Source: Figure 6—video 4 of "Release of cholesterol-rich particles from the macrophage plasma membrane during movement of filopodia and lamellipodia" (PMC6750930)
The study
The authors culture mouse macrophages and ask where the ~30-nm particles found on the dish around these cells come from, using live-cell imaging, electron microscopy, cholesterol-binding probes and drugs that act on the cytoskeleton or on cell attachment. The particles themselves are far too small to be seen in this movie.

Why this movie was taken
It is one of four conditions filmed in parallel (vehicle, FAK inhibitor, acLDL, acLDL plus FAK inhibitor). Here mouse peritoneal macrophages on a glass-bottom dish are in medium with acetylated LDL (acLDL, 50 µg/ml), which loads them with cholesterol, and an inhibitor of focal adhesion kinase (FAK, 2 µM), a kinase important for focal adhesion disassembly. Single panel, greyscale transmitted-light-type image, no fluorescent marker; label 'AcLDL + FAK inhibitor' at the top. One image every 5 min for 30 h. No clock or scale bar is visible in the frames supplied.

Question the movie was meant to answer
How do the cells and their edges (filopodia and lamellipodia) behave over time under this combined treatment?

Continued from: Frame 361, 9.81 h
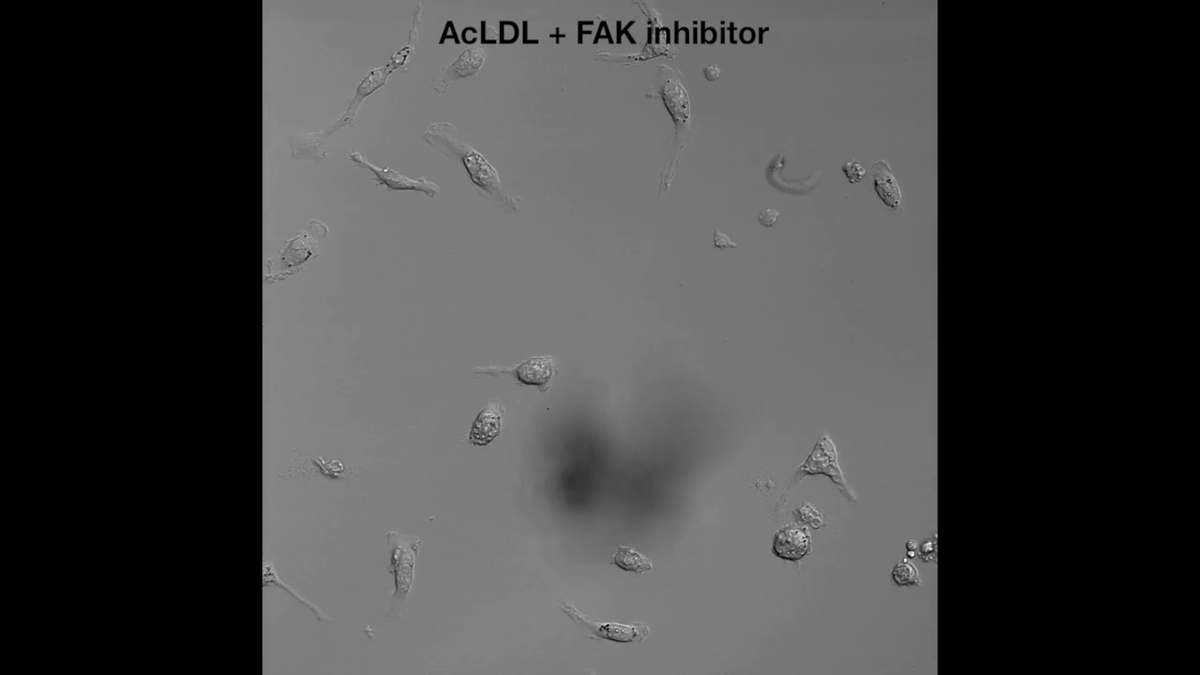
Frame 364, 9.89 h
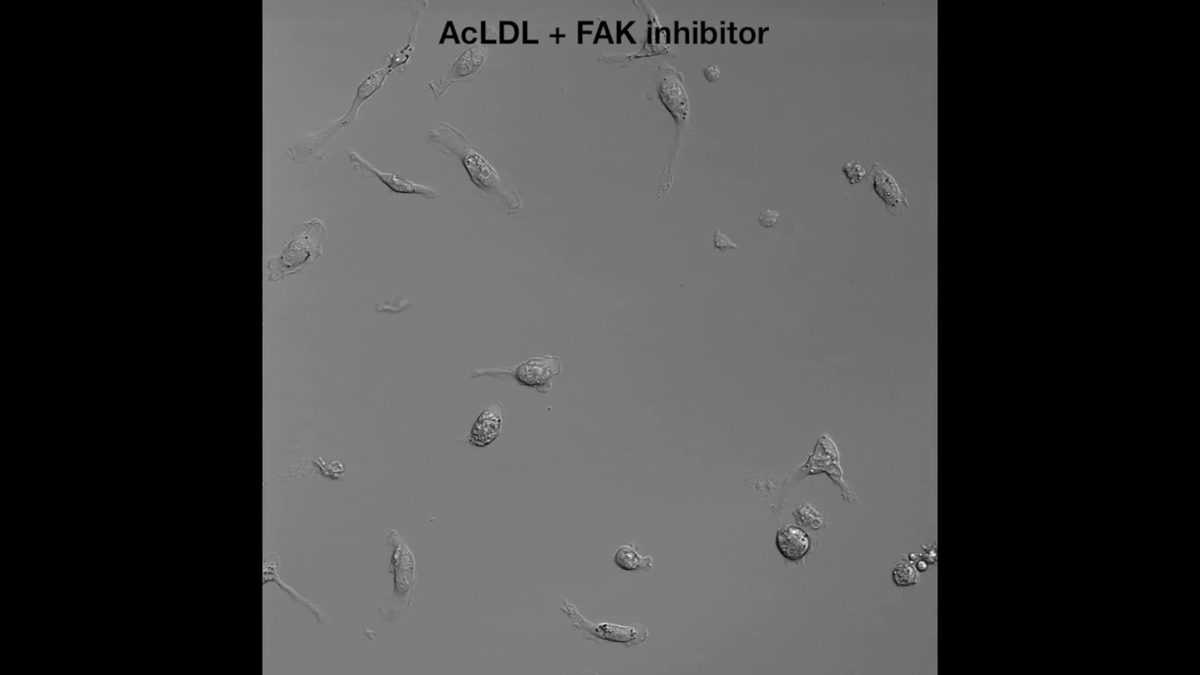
The macrophages rework their edges within about one five-minute sampling step while most bodies barely move, so local actin turnover remains fast under FAK inhibition.

The large round cell at lower right contracts again into a smooth, sharply refractile sphere with fine strands radiating from its rim, so the respreading I suggested did not continue. Those strands are probably retraction fibres, drawn out where membrane stays attached as the cortex pulls inward. The small cell in the lower middle draws in its ragged margin, keeping one short, lobed process, much as it looked at 9.7 h. It is cycling between ruffled and trimmed shapes in place, which fits repeated protrusion and withdrawal and gives no sign of death.

Others protrude: the cell near the label spreads a small fan, the central cell extends its ruffled front, and the far-left cell broadens its upper margin. The far-right cell loses its upper lamellipodium as ruffles appear at its opposite end, reversing again without net travel. The top-left cell advances its sheet slightly, its rear process still held.

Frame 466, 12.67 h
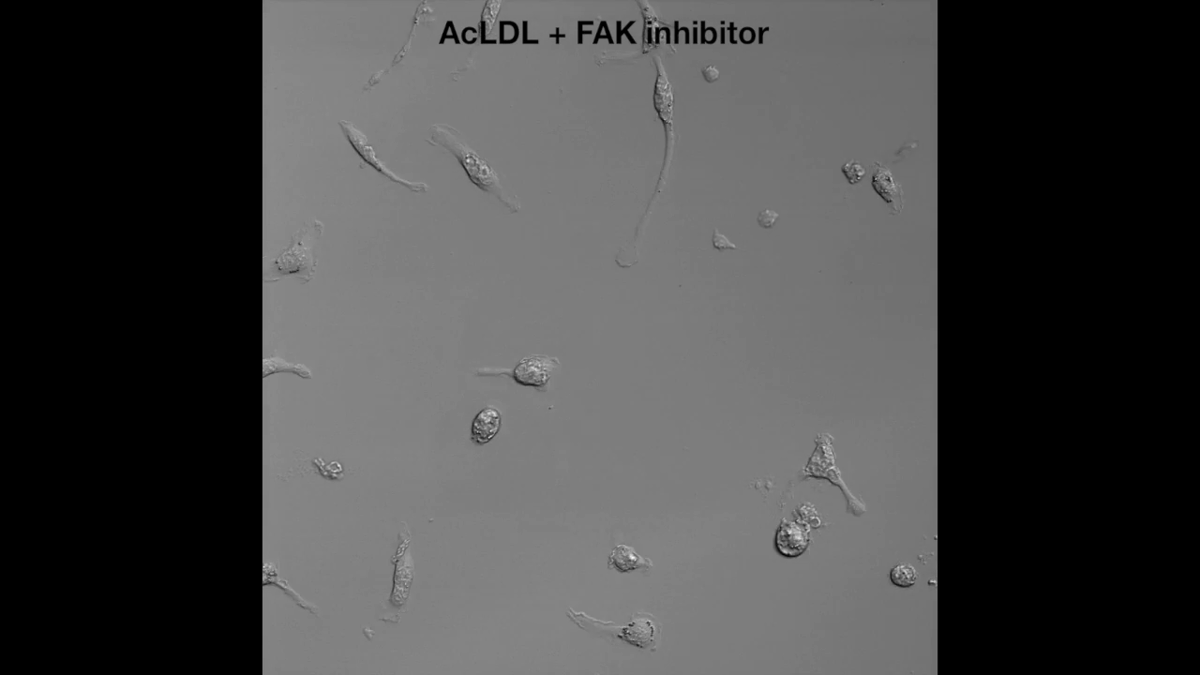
The macrophages continue to travel by moving their bodies into processes that had stayed attached. The top-left cell's stretched front sheet collapses to a ragged strand by about 11.3 h. Its body then slides back toward its long-held rear process and has largely left the field by 12.2 h, so that rear was a foothold, not simply a failed release. The upper-left spindle cell also reverses, leaving a thin tail, and a new cell pushes a process in from the left margin after about 11.2 h.

The spindle cell near the label extends its former tail as a long process, fastest before 10.8 h, ending in a small fan while its body hardly moves. This fits actin-driven protrusion at the tip rather than tail stretching.

The three-armed cell withdraws its flank sheet to beaded strands, probably retraction fibres, as another arm grows a lamellipodium. The large round cell repeatedly puts out small flaps and rounds again without stable spreading. The small lower-middle cell keeps ruffling its thin margins in place.

The apoptotic fragments have mostly vanished by 10.8 h, probably detached. Both central bodies stay put, the lower losing its fringe.

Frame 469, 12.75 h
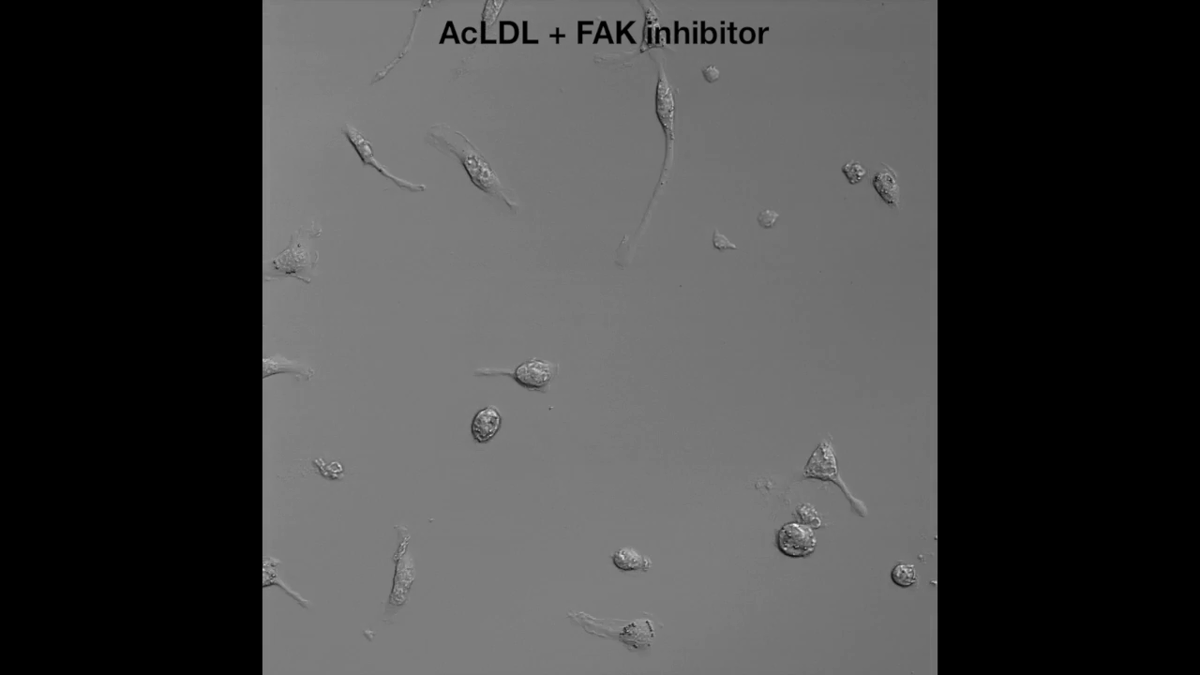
The macrophages trim and rebuild the ends of their processes within minutes while most bodies stay put, so edges remain dynamic after more than 12 h in inhibitor. The spindle cell near the label loses the rounded fan at the tip of its long process, leaving a faint, narrow end at almost the same place. Its lamellipodium has collapsed but the process still holds, as if branched actin there turned over faster than the adhesions behind it.

Two rear processes at the top-left and lower-left margins shorten slightly at their tips, consistent with continued local release. The three-armed cell narrows its upper ruffled margin to a point.

The large round cell loses its small marginal flaps as its body widens slightly, still without stable spreading. The small lower-middle cell draws in its thin margin again, becoming smooth with a knobbly stub, another turn of its in-place cycle. The far-right cell again shifts its thin margin toward the opposite end.

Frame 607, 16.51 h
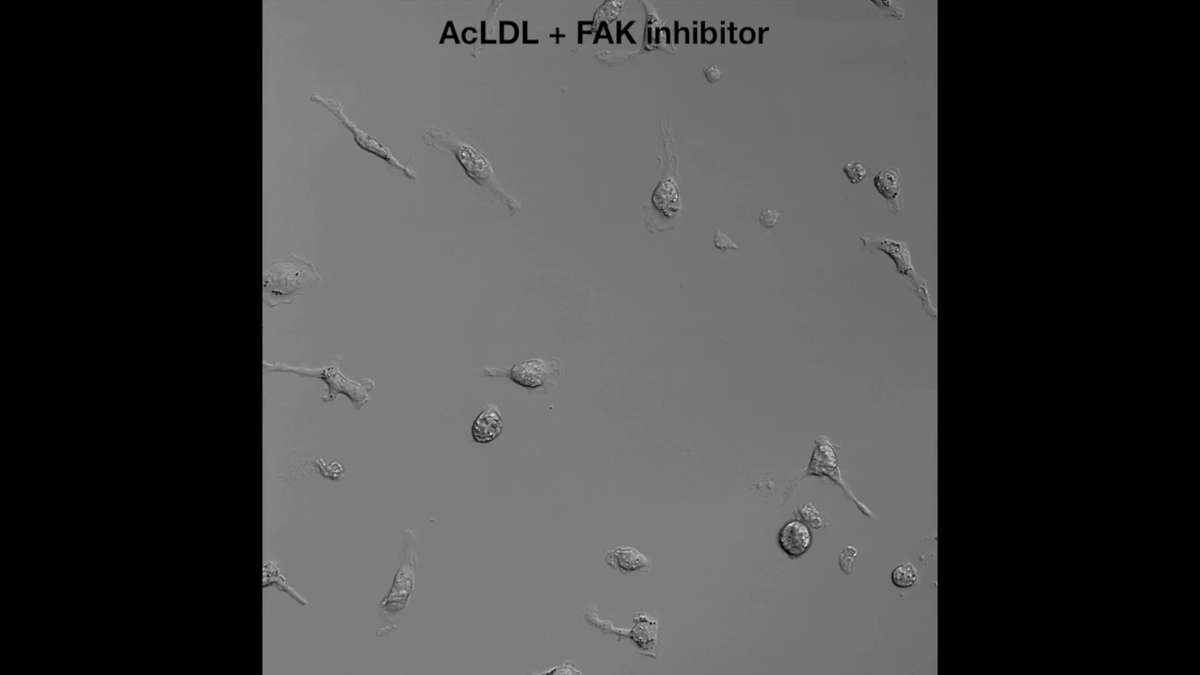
The macrophages still complete the whole crawling cycle after 16 h in inhibitor, but as a stop-and-go sequence. The spindle cell near the label pulls in about half of its long process between 13.4 and 14.0 h, so the tip hold I noted was temporary. It then rebuilds a fan by 15.3 h, and within roughly the next half hour its body slides into the process, leaving a frayed tail. Renewed grip at the tip followed by myosin contraction probably drives that transfer.

The cell entering from the left margin moves its body forward and splits its front into competing lobes, while its long rear remains attached. A second newcomer enters at the right edge by about 15.2 h behind a broad lamellipodium, drawing a long rear process after it. The top-left rear process finally withdraws by about 14.6 h. The upper-left spindle cell slides one way and then back, gaining little ground.

The small lower-middle cell keeps ruffling at both ends without moving. The large lower-right cell stays round. Dark granules cluster in several cells, but these images cannot identify them as cholesterol stores.

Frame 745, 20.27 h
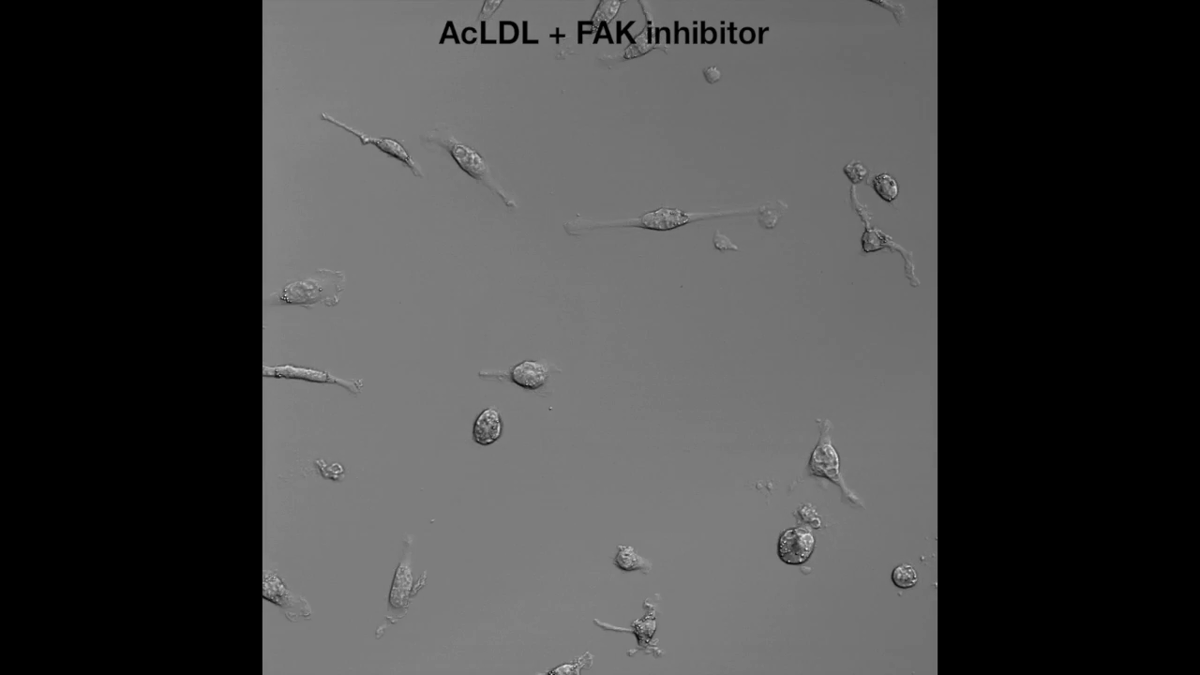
The macrophages can still reorient completely after 20 h in inhibitor, but competing fronts can cancel travel. The spindle cell near the label draws in its frayed tail by about 17 h, leaving fibres that fade by 19 h. Between 17.2 and 17.8 h it opens two opposite lamellipodia, one slightly before the other and roughly across its old axis. Both then lengthen into thin, fan-tipped arms, one passing over or beside a small round cell, while the body narrows in place. Branched actin probably drives each tip, with adhesions at both ends holding the body in a tug-of-war.

The left-margin cell loses its forked front by 17.8 h, and its body slides back toward its anchored rear, undoing its earlier advance. The newcomer from the right edge extends an arm that reaches the remnant of the cell that blebbed at 1.5 h by 18.4 h and keeps that apparent contact without visibly engulfing it; the older far-right cell beside it loses its margin and rounds.

The small lower-middle cell continues to ruffle in place. The large round cell enlarges slightly, with coarser contents and a small bleb-like bulge, but still does not spread; swelling or early injury is possible.

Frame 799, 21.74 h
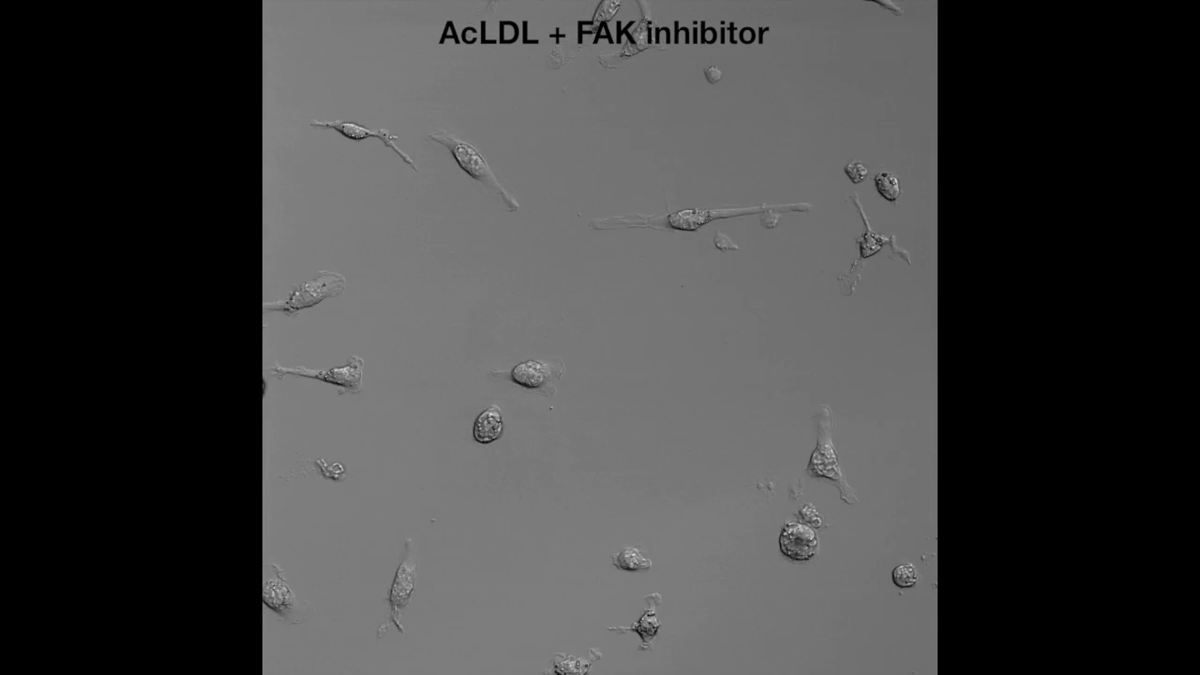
The macrophages resolve several stalled contests by letting one end go, so rear release and body transfer continue beyond 21 h in inhibitor. In the two-armed cell, one arm extends steadily while the opposite tip retracts between 20.8 and 21.0 h; only then does the body shift toward the extending arm, leaving the other as a frayed trailing process. Loss of grip at one tip, with myosin pulling, probably broke the tug-of-war.

The left-margin cell opens a small fan by 20.8 h and its body slides in by 21.0 h, drawing out a thin tail. The tail's far end enters the field by the end, so the anchored rear I described has at last released. The upper-left spindle cell widens its leading process before its body follows, mostly after 21.0 h, leaving a beaded tail.

The newcomer at far right grows a third arm by 20.8 h and its first arm draws back from the dead remnant, so that contact ended without engulfment. The large round cell loses its bulge but remains unspread, leaving injury unproven.

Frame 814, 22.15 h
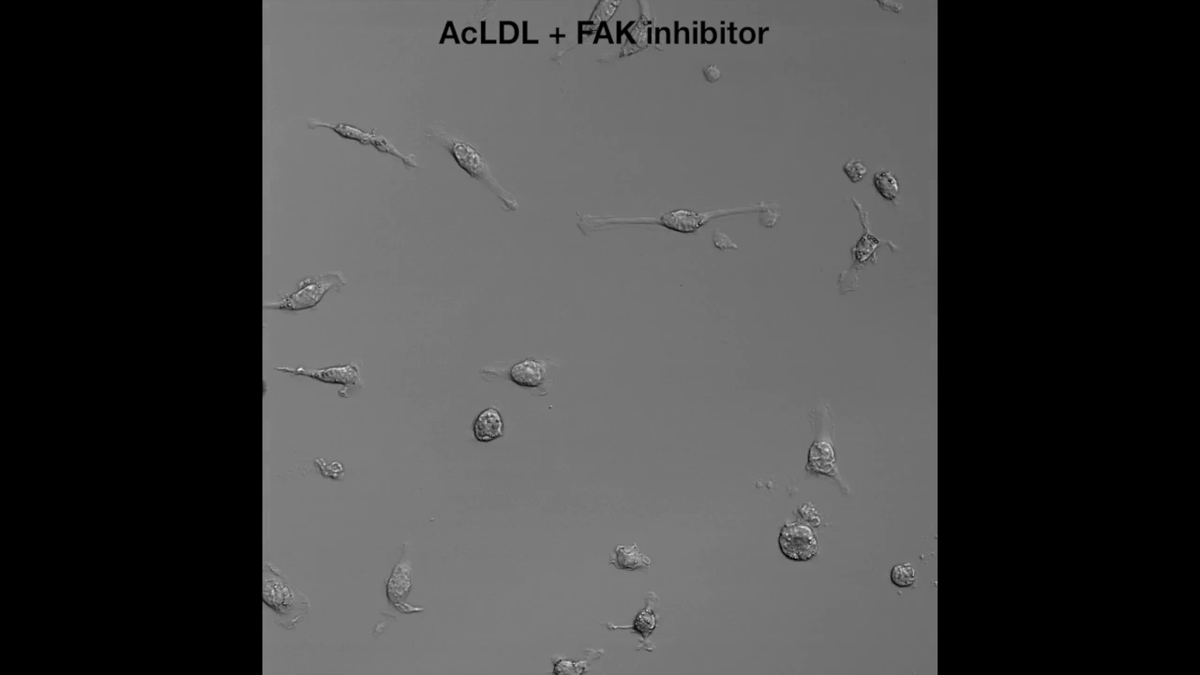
The macrophages keep shifting grip between opposite ends, so a released process can become a protrusive end again within half an hour. The two-armed cell, whose tug-of-war I described as broken, goes back into balance: its long arm gradually shortens while its frayed trailing process narrows into a stalk, lengthens slightly and forms a fan at its tip, and the body slips only a little that way. Branched actin has probably restarted at the old rear as hold weakened at the former front, so that resolution was temporary.

The upper-left spindle cell shows a similar hint: its beaded tail thickens and carries a small fan by 22.0 h. The lower-left spindle cell swings its tail foot sideways after 21.96 h, leaving faint material nearby, possibly shed membrane or a thin adherent remnant.

The far-right cell shortens one arm, while the cell above the large round one rounds its body and thins its tail, suggesting local contraction. The large round cell is unchanged.

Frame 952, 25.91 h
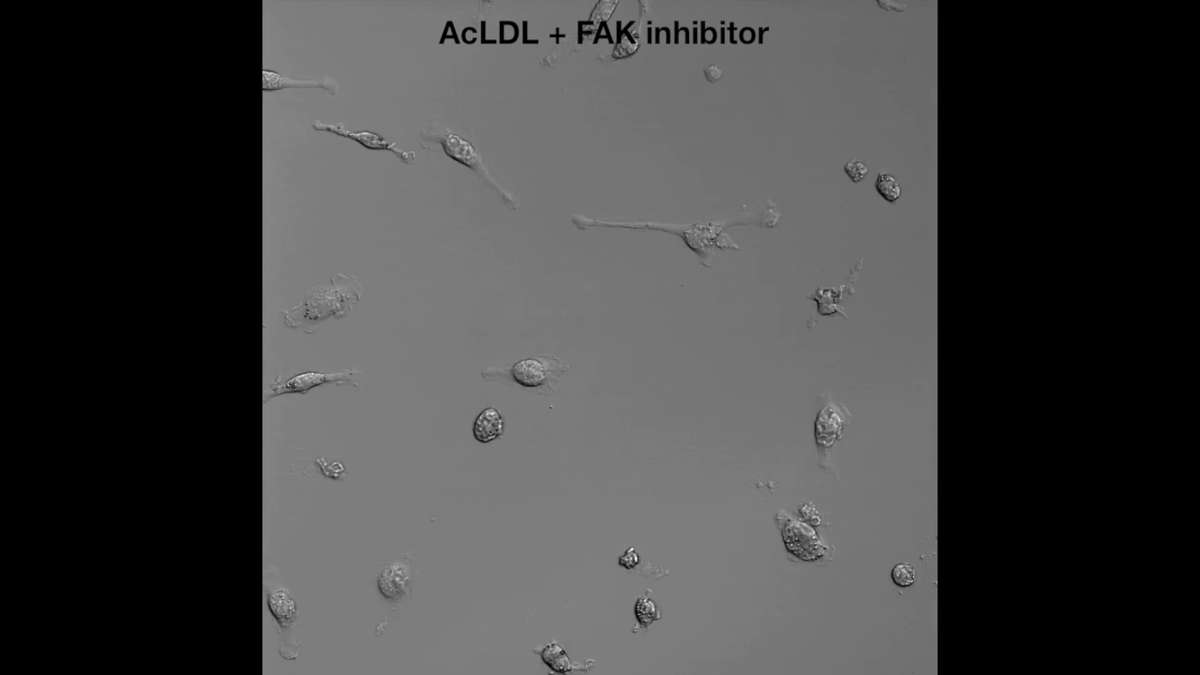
The macrophages still convert protrusion into travel after 25 h in inhibitor, and the large lower-right cell finally respreads. It stays round until about 23.4 h, then loses its smooth rim, opens thin margins at both ends and elongates by 25.9 h. Lasting injury now looks less likely; its cortical tension has probably eased as new adhesions gained hold.

The cell above it lengthens its upper process until 23.4 to 24.0 h and loses its lower tail, then moves its body up as the process shortens. The two-armed cell first extends its old rear while its other arm frays, but after 24.0 h its body goes the other way, against the small triangular cell; the far tip draws in only by 25.3 h. Traction at the near end probably won.

Of the two cells at the left margin, the upper frees its tail and spreads flat by 25.3 h, while the spindle cell below stretches, then moves its body back toward the margin. The far-right cell slides into its newest arm by 22.6 h and leaves its older arms as a forked, beaded strand. The small lower-middle cell, still ruffling at 22.3 h, bursts into blebs at about 22.5 h, leaving faint residue where its process lay; this looks like apoptosis, cause unknown.

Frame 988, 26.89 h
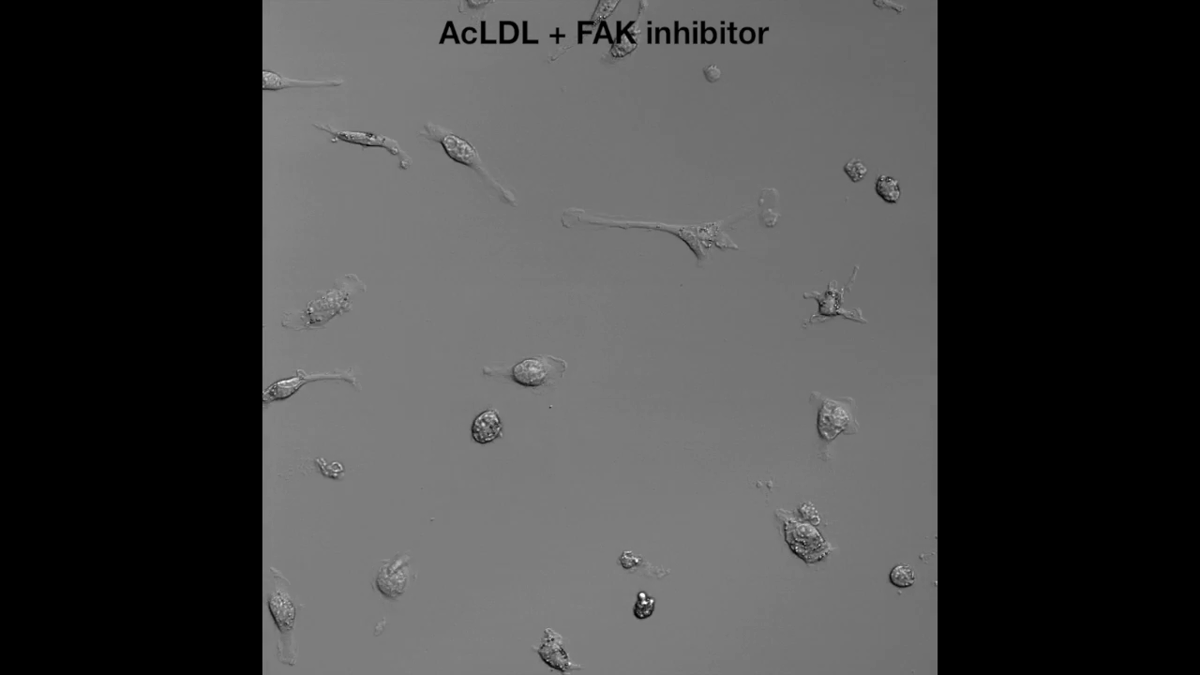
The macrophages still protrude and crawl after almost 27 h in inhibitor, but the bottom cell, which crawled earlier in the movie, now appears to be dying. It loses its thin margins and rounds up by about 26.4 h, turns dark and knobbly, then shrinks as bright blebs bulge out between 26.6 and 26.9 h. That sequence fits apoptosis, with myosin contraction pushing membrane off a weakened cortex; its cause is unknown. The blebbed cell just above it stays compact and loses much of its refractility by 26.7 h, consistent with lysis.

Elsewhere edges remain active. The far-right cell, reduced to a compact body, regrows several short arms, mostly after 26.5 h. The two-armed cell broadens and extends its long arm's tip while its opposite end, a thin link to a small fan beside the small round cell, becomes fainter, so renewed branched-actin assembly is probably shifting the balance again. The cell above the large lower-right one spreads an angular front and shortens its tail, its body shifting only slightly. The large cell keeps its irregular margins, so its respreading has held for now.

